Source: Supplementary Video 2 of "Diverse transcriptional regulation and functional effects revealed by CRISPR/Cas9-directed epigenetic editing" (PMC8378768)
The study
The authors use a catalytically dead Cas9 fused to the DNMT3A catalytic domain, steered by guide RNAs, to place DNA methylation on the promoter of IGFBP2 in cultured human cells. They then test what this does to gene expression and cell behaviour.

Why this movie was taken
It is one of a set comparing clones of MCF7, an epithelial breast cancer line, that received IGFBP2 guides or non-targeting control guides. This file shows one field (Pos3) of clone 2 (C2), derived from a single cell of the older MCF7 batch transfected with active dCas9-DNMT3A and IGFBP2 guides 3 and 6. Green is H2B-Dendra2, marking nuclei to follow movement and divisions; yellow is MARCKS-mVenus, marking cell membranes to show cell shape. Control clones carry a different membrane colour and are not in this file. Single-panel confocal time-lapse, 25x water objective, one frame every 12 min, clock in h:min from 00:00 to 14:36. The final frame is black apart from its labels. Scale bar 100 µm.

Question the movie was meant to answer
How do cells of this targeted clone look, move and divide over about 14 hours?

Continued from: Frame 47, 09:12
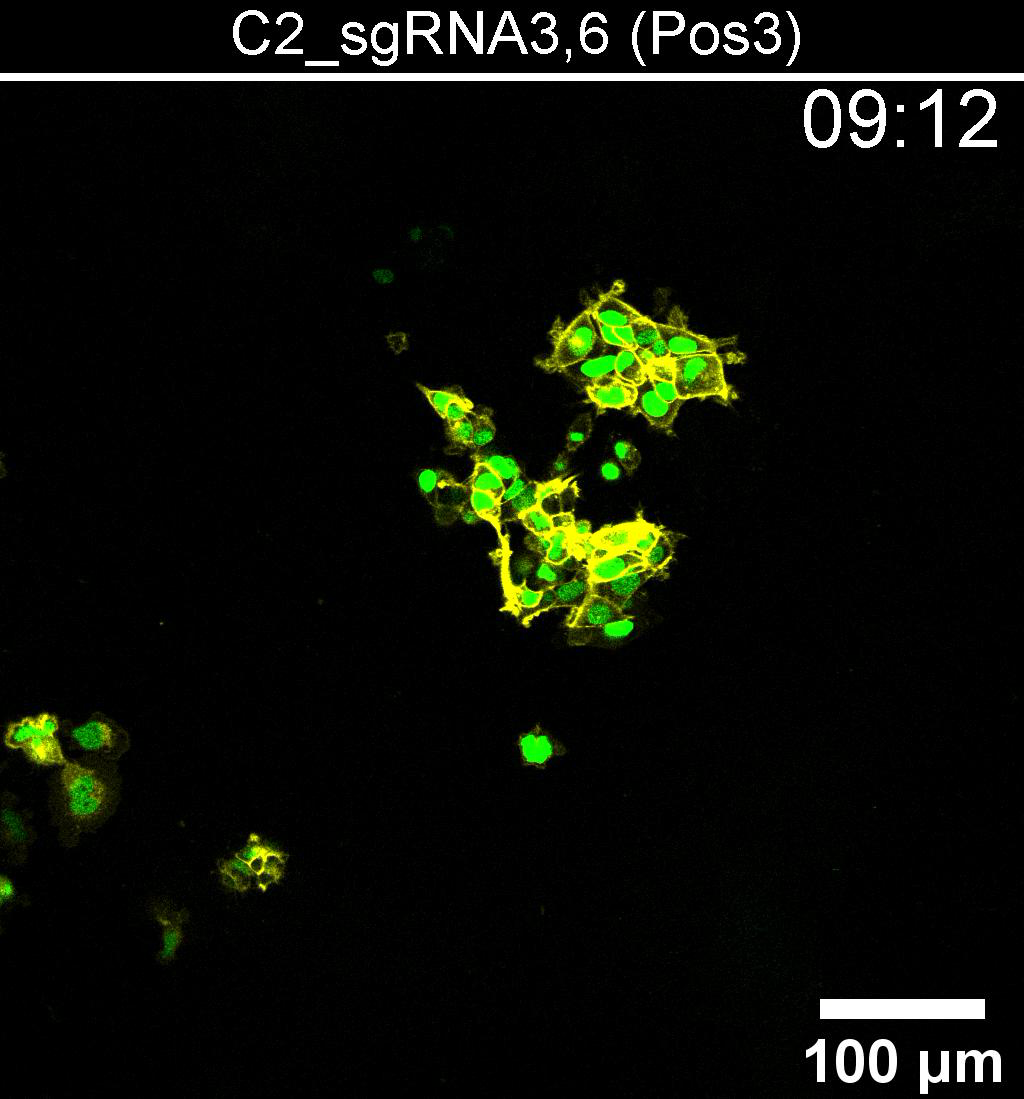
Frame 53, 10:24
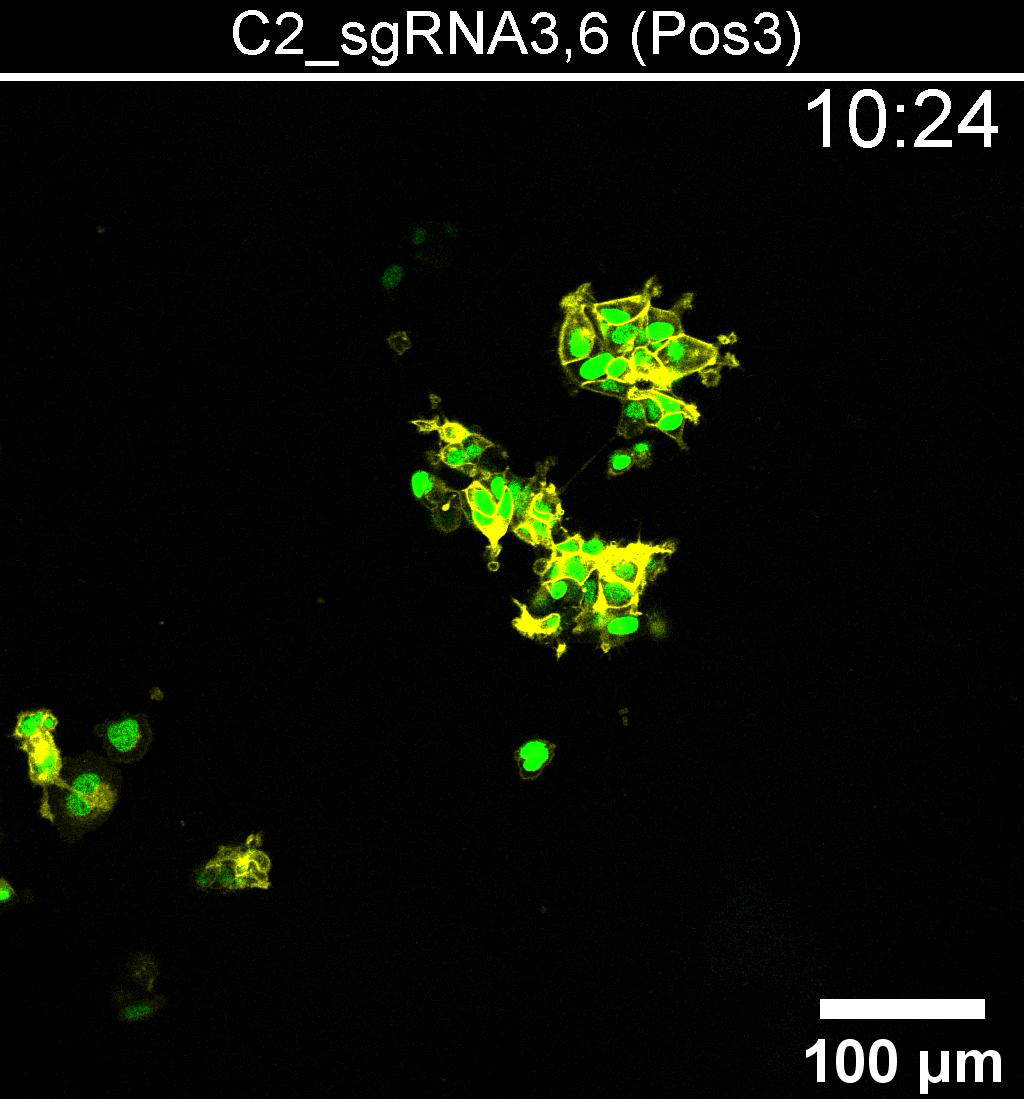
The tension bridge fails, so the reconnection I described was temporary. The strand, strongly labelled with MARCKS-mVenus, holds until 09:24 and has parted by 09:36. One stump shortens into a tapered tail on the left-hand cells, the other into the clump at the lower sheet's corner. Recoil from both ends suggests that pulling exceeded what its contacts or membrane could bear. By 10:24 the left-hand cells join the lower sheet only by a narrow neck.

The gap cell's daughters go separate ways: by 09:48 one lies against the upper sheet and its sister against the left-hand cells. From 10:00 a fine thread, nearly 50 µm long by 10:24, runs from one sister's place to the other's. It is probably the drawn-out bridge left by cytokinesis, though a retraction fibre could look alike. The division thus placed one daughter in each group.

The upper-sheet mitosis probably finishes too: where one dim cell was, two small nuclei lie beside the arriving daughter by 09:48. This sheet also strains: its innermost cells shift toward the gap, and by 10:24 a spiky-edged cleft lies between them and their neighbours, probably a junction being pulled open.

A loose dim cell migrates about 50 µm away from the distant cluster, while the isolated cell remains undivided.

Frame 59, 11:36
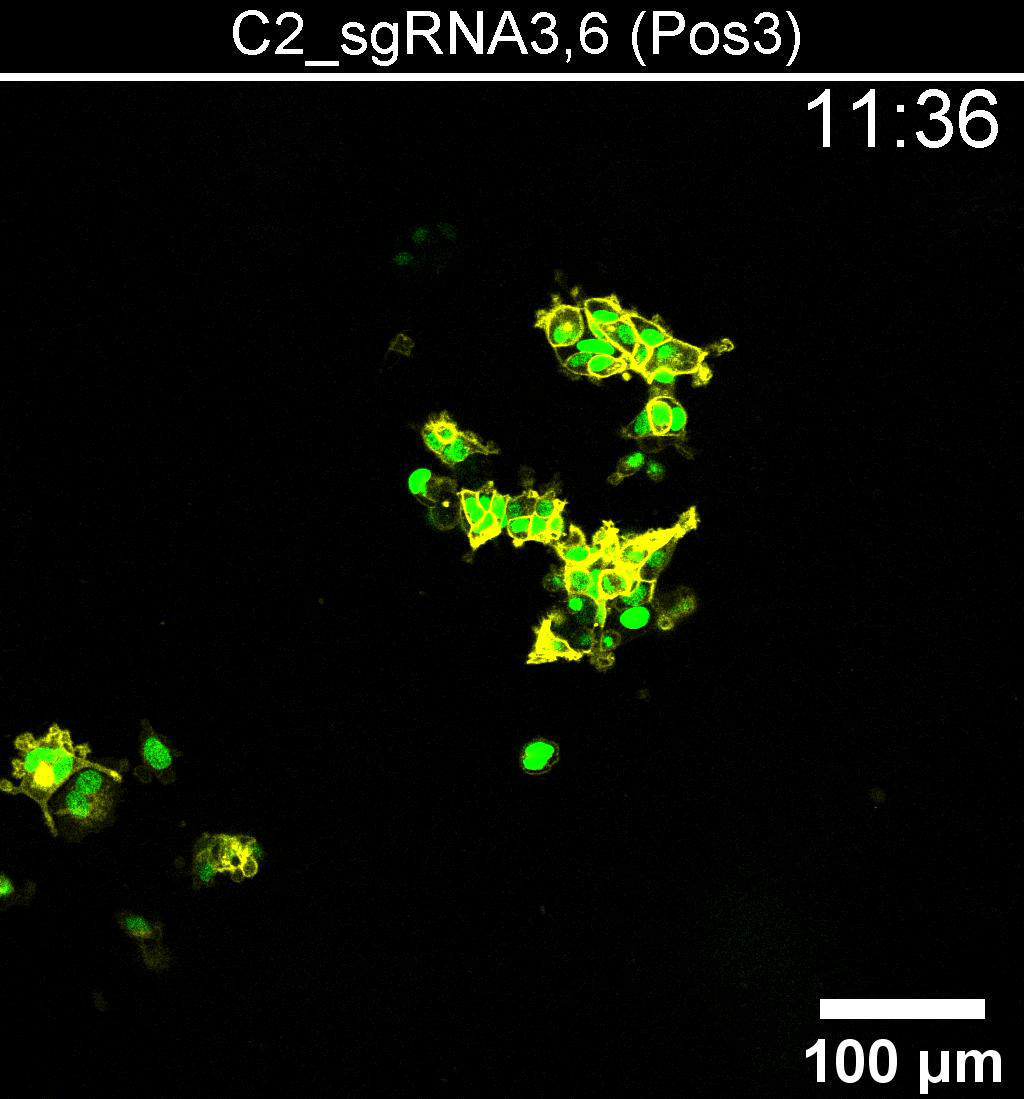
The upper sheet is now shedding cells along the line where it was strained, but by stretching rather than opening. The spiky cleft closes by about 11:00, so that contact did not tear as I suggested. Instead, the innermost cells are drawn out, probably together with the gap cell's daughter that joined them. By 11:36 they form a compact knot, linked to the sheet through one dimly labelled cell whose nucleus lies in the neck, while the sheet itself lengthens into an oblique band. Tight MARCKS-mVenus borders within the knot suggest that its cells hold each other better than the sheet holds them. The fine thread across the gap breaks: it is interrupted by 10:36 and gone by 11:00.

The lower sheet reaches toward this knot with a tapering process that advances roughly 20 µm without touching it. The left-hand cells stay on their narrow neck and heal a brief hole.

The two small round cells beside the knot are the pair that has lingered in the gap since the first tear, not daughters of the recent mitosis. I see no new division. Far from the colony, a cell contracts and then sprouts several knobbed processes by 11:00, and a loose dim cell crawls about 50 µm toward the distant groups.

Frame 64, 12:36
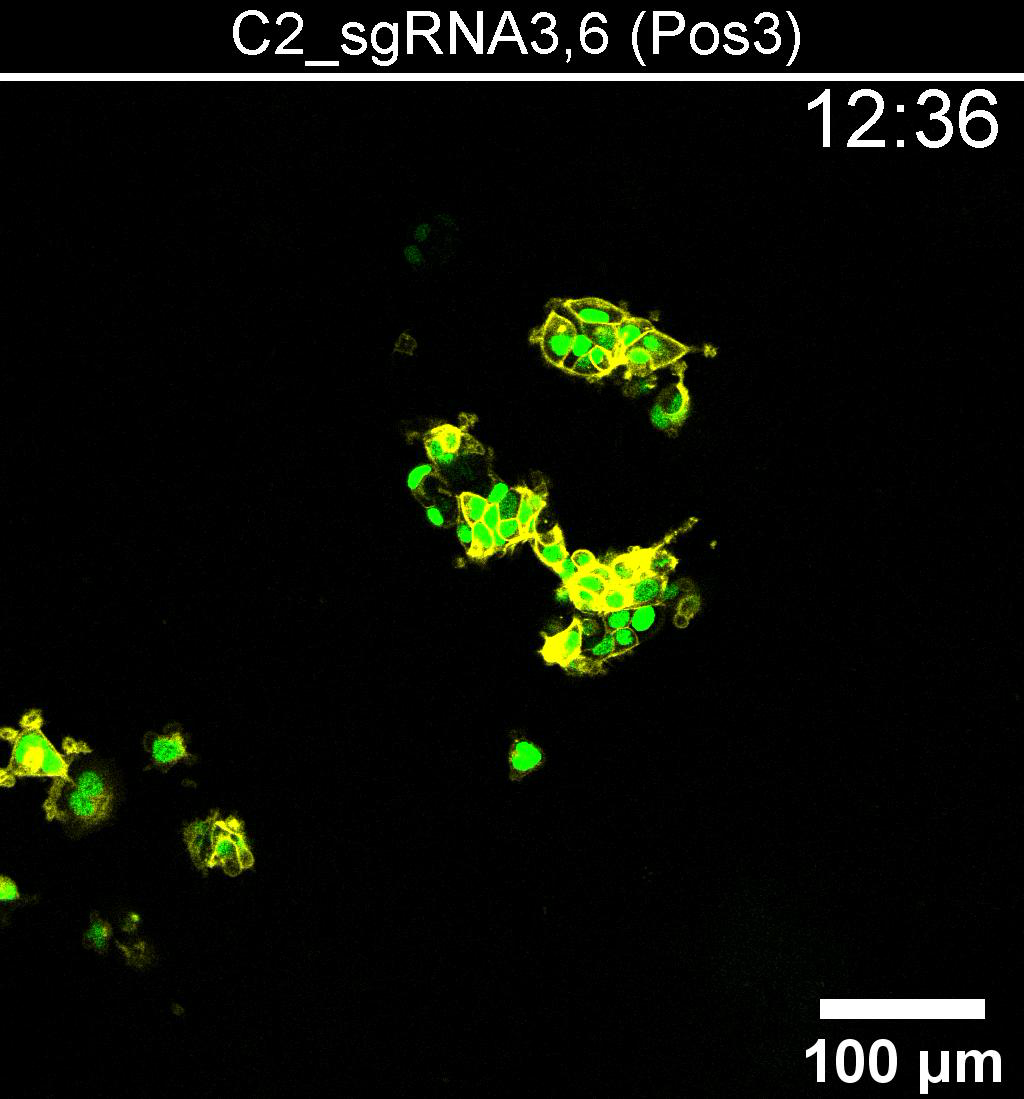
The upper sheet reels in the cell that formed its neck, but the knot beyond it stays outside. The neck cell's nucleus, stretched between sheet and knot at 11:36, is drawn to the sheet's near corner, where the cell is rounded by 12:00. Such a quick return suggests elastic recoil after adhesions to the dish let go. The knot still shows four nuclei at 12:00. From 12:12 only two dim ones remain in view, with a bright MARCKS-mVenus tail pointing back to the sheet, yet the sheet gains no nuclei. The other knot cells have therefore probably left the optical section rather than rejoined. The small round pair in the gap also disappears from the section by 12:36.

The lower sheet compacts: its bright flanking cell rounds against it, and dim cells beneath pack into a polygonal group. Its reaching arm thins to a beaded strand, probably a retraction fibre. The neck to the left-hand cells narrows to a chain of stretched cells but holds.

Division continues at this sheet's outer edge, where a rounded cell shows condensed H2B-Dendra2 at 12:00 and a metaphase plate at 12:12 and 12:24; I cannot confirm anaphase. A second rounded cell, beside the bright flanking cell, has clumped chromatin at 12:12 only, perhaps prometaphase. The isolated cell becomes angular but remains undivided.

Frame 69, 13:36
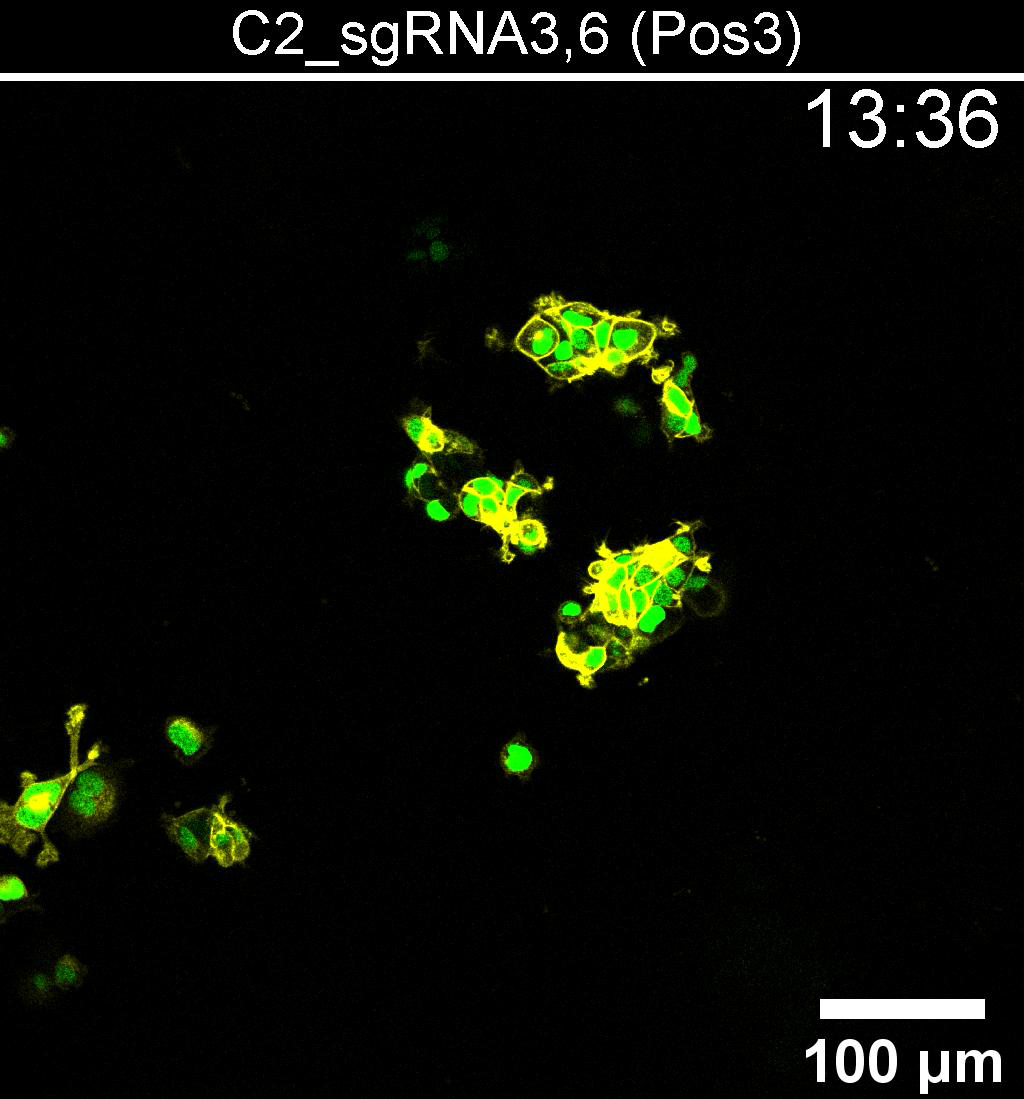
The strained neck between the left-hand cells and the lower sheet finally breaks, dividing the former colony further. It stretches but holds through 13:24, then by 13:36 about 40 µm separates the two groups. The last neck cell now appears rounded against the left-hand group, while the lower sheet compacts away. After hours of slow thinning, this quick recoil from both sides fits stored actomyosin tension released when one contact or adhesion gave way. MARCKS-mVenus borders within each group stay continuous, so the narrow chain was the weak point, not cohesion in general.

The shed knot loses its tether to the upper sheet by 13:12 but stays together: a brightly outlined cell is back in view at 12:48, and by 13:36 several nuclei form an elongated cluster close to the sheet's corner, so rejoining remains possible. One of the small round gap cells also reappears at 12:48, then fades from the section.

The outer-edge mitosis probably finishes: two nuclei occupy its place by 13:24 and are fuller and parted by a cell border at 13:36. At the field's edge, a cell body shifts away while a knobbed process stays planted, suggesting an adhesive trailing fibre. The isolated cell rounds without dividing.

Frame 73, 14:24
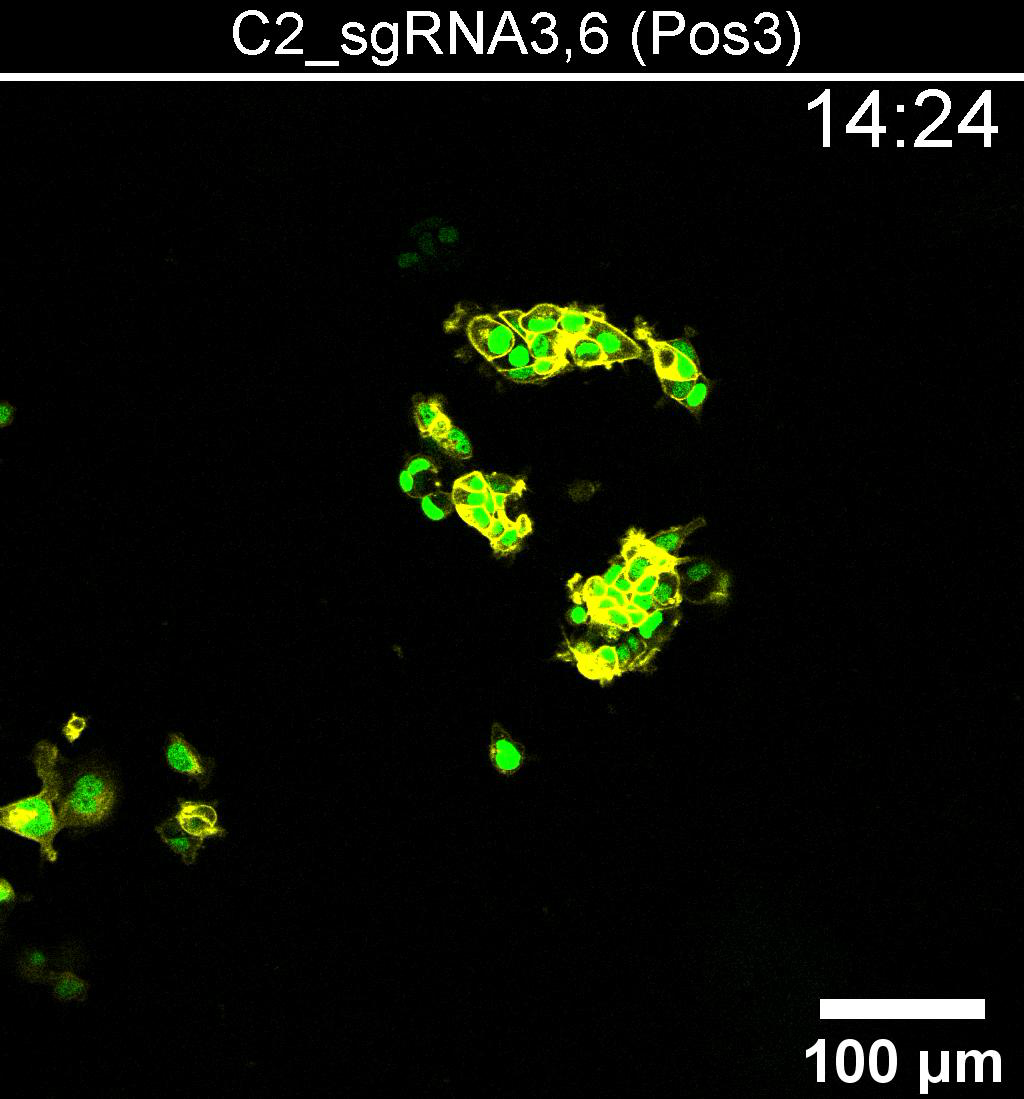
The upper sheet appears to be regaining contact with the cells it shed. The detached cluster moves up to its corner by 14:00, a small gap shows at 14:12, and by 14:24 the corner is drawn into a point that meets the cluster's process. The sheet meanwhile shifts away and lengthens, so the point looks like a contact under pull, although the section cannot prove a junction.

The other break holds. The left-hand group and lower sheet stay apart; the rounded neck cell is probably absorbed into the left-hand group, which compacts and becomes concave toward the gap. The lower sheet also stays compact.

At the field's edge, the cell's trailing fibre snaps by 13:48, and its MARCKS-mVenus-labelled tip stays planted as a fragment, supporting strong local adhesion.

I see no new division. The isolated cell becomes pointed but never divided. Stretching, breaking and rejoining thus dominate in this clone, but without a control they cannot be attributed to IGFBP2 targeting.

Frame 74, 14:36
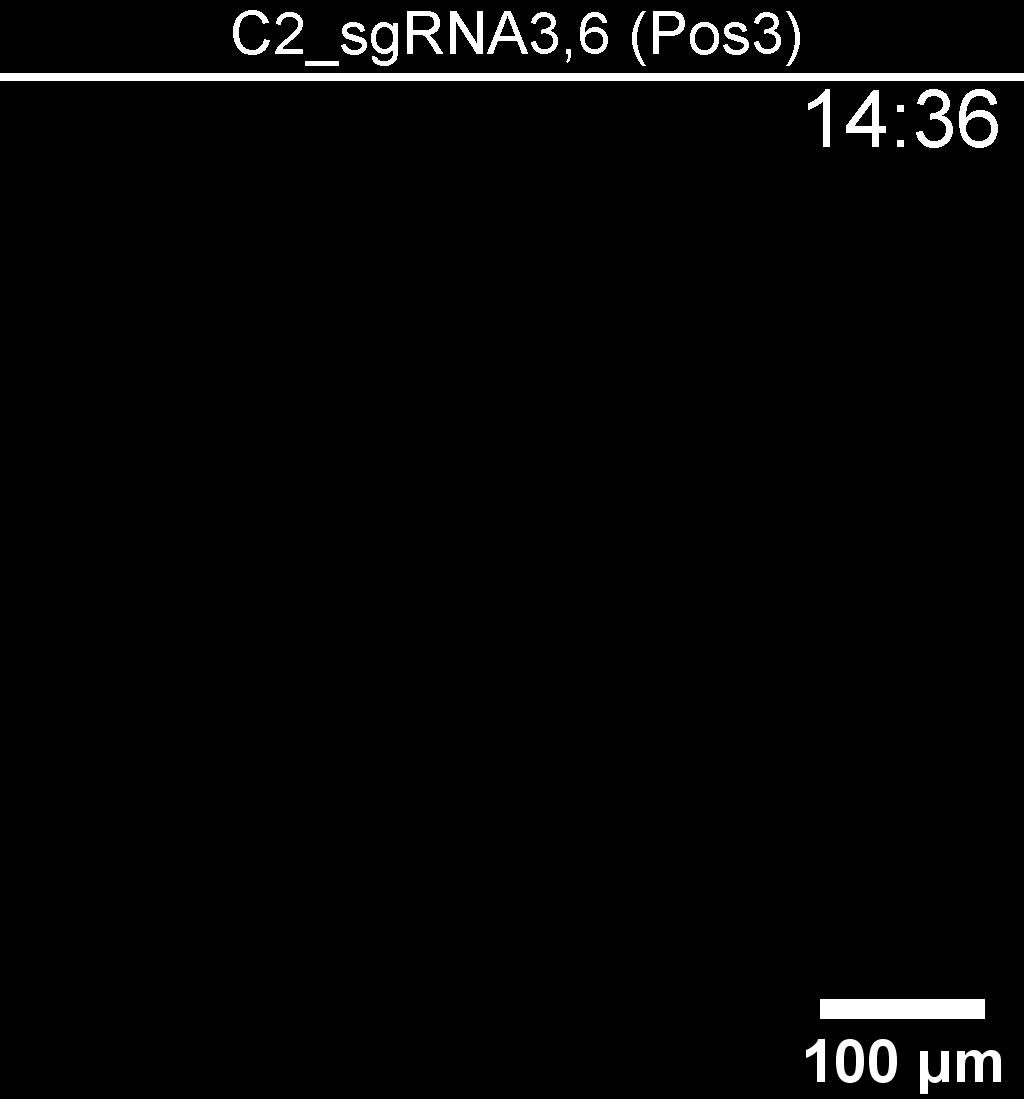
The cells cannot be followed past 14:24: the frame at 14:36 holds no image, so the simultaneous loss of H2B-Dendra2 and MARCKS-mVenus everywhere marks the end of the recording, not death, detachment or bleaching.

The biology therefore ends with the clone's former colony in separate compact groups. Whether the upper sheet's pointed contact with its shed cluster would have matured into a junction or snapped remains open. Over 14 hours, three divisions were confirmed by paired daughters, two more probably finished, and other condensed cells left the section unresolved. One division put its daughters into different groups. The main behaviour was repeated stretching, recoil and regrouping, with cells inside each group mostly staying joined. This suggests that contractile tension often exceeded the strength of narrow links and local adhesions to the dish. Whether IGFBP2 methylation contributes needs control clones and more fields.

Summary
MCF7 cells grow as cohesive epithelial groups in which cell-cell junctions, adhesions to the dish and actomyosin contraction (inferred, not imaged) oppose one another. At 00:00 the clone forms one curved colony, outlined by continuous MARCKS-mVenus borders, with loose cells nearby. Its neck tears by about 01:00, leaving two sheets that extend ruffled arms with little net advance. Between 03:36 and 03:48 a cell stretched out from the left arm is lost from its strand, probably recoiling to its cluster. The sheets nearly meet at 06:36, but the lower one's process to the gap cells fails by 08:00, as a gap cell rounds for mitosis, and a strand that partly bridges the lower sheet by 09:12 snaps by 09:36. The upper sheet stretches out a knot of cells by 11:36, reels in only the neck cell by 12:00, loses its tether to the knot by 13:12 and appears to touch it again at 14:24. The left-hand group breaks from the lower sheet by 13:36. H2B-Dendra2 shows three completed divisions, by 00:36, 04:00 and 09:12, and two probable ones, in the upper sheet by 09:48 and at the lower sheet's edge by 13:36.

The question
The movie answers the question for this field. Cells of this clone are mostly polygonal and cohesive within groups, while edge cells become spindle-shaped or ruffled (00:00, 04:36, 12:36). They move mainly by stretching, recoil and regrouping (03:36–03:48, 11:36–12:00, 13:24–13:36); a few loose cells travel 50 µm or more. They divide within or beside the colony: daughters of the 04:00 division stay in their sheet, while those of the 09:12 division join different groups. Division rate is not measurable, because cells leave the optical section. In the study's control video (clone 1, one field), a smaller colony opens a hole that becomes a cleft but stays in one piece; its outline overlaps itself by about 91% between frames, against 83% here. Targeted clone 5 is as restless (81%) yet stays mostly one sheet with one shed group. Single fields with different colony sizes and membrane labels cannot show that IGFBP2 targeting caused the difference, and 14:36 contains no cells.

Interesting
The colony failed at narrow links while borders within groups mostly held, with the lower sheet's holes an exception. Stored contractile tension may set where a colony divides. I am fairly sure of the pattern, but less sure of the cause. Laser-cutting a neck, inhibiting myosin, and imaging E-cadherin and focal adhesions in targeted and control clones would test it.

The gap cell linked the two sheets until it rounded to divide; its daughters then joined opposite groups, with a fine thread between their places from 10:00 to 10:24. Mitosis may thus cut a weak link and share daughters between fragments. I am sure of the division and moderately sure of the daughters' paths; the thread could be a cytokinetic bridge or a retraction fibre. A tubulin or midbody marker would tell.

Cells leave MARCKS-mVenus-labelled fragments on the dish: a remnant ahead of the left arm stays almost in place from 07:48 to at least 13:00, and a planted tip remains after a fibre snaps by 13:48. Adhesions there may outlast the membrane link. I am moderately sure; paxillin and integrin imaging would help.

The isolated cell's nucleus changes from horseshoe to lobed to compact without dividing. This could be a soft nucleus indented by a vacuole or engulfed body, or overlapping nuclei. I am sure of the change but unsure of its cause; z-stacks with lamin and lysosome markers would separate these.

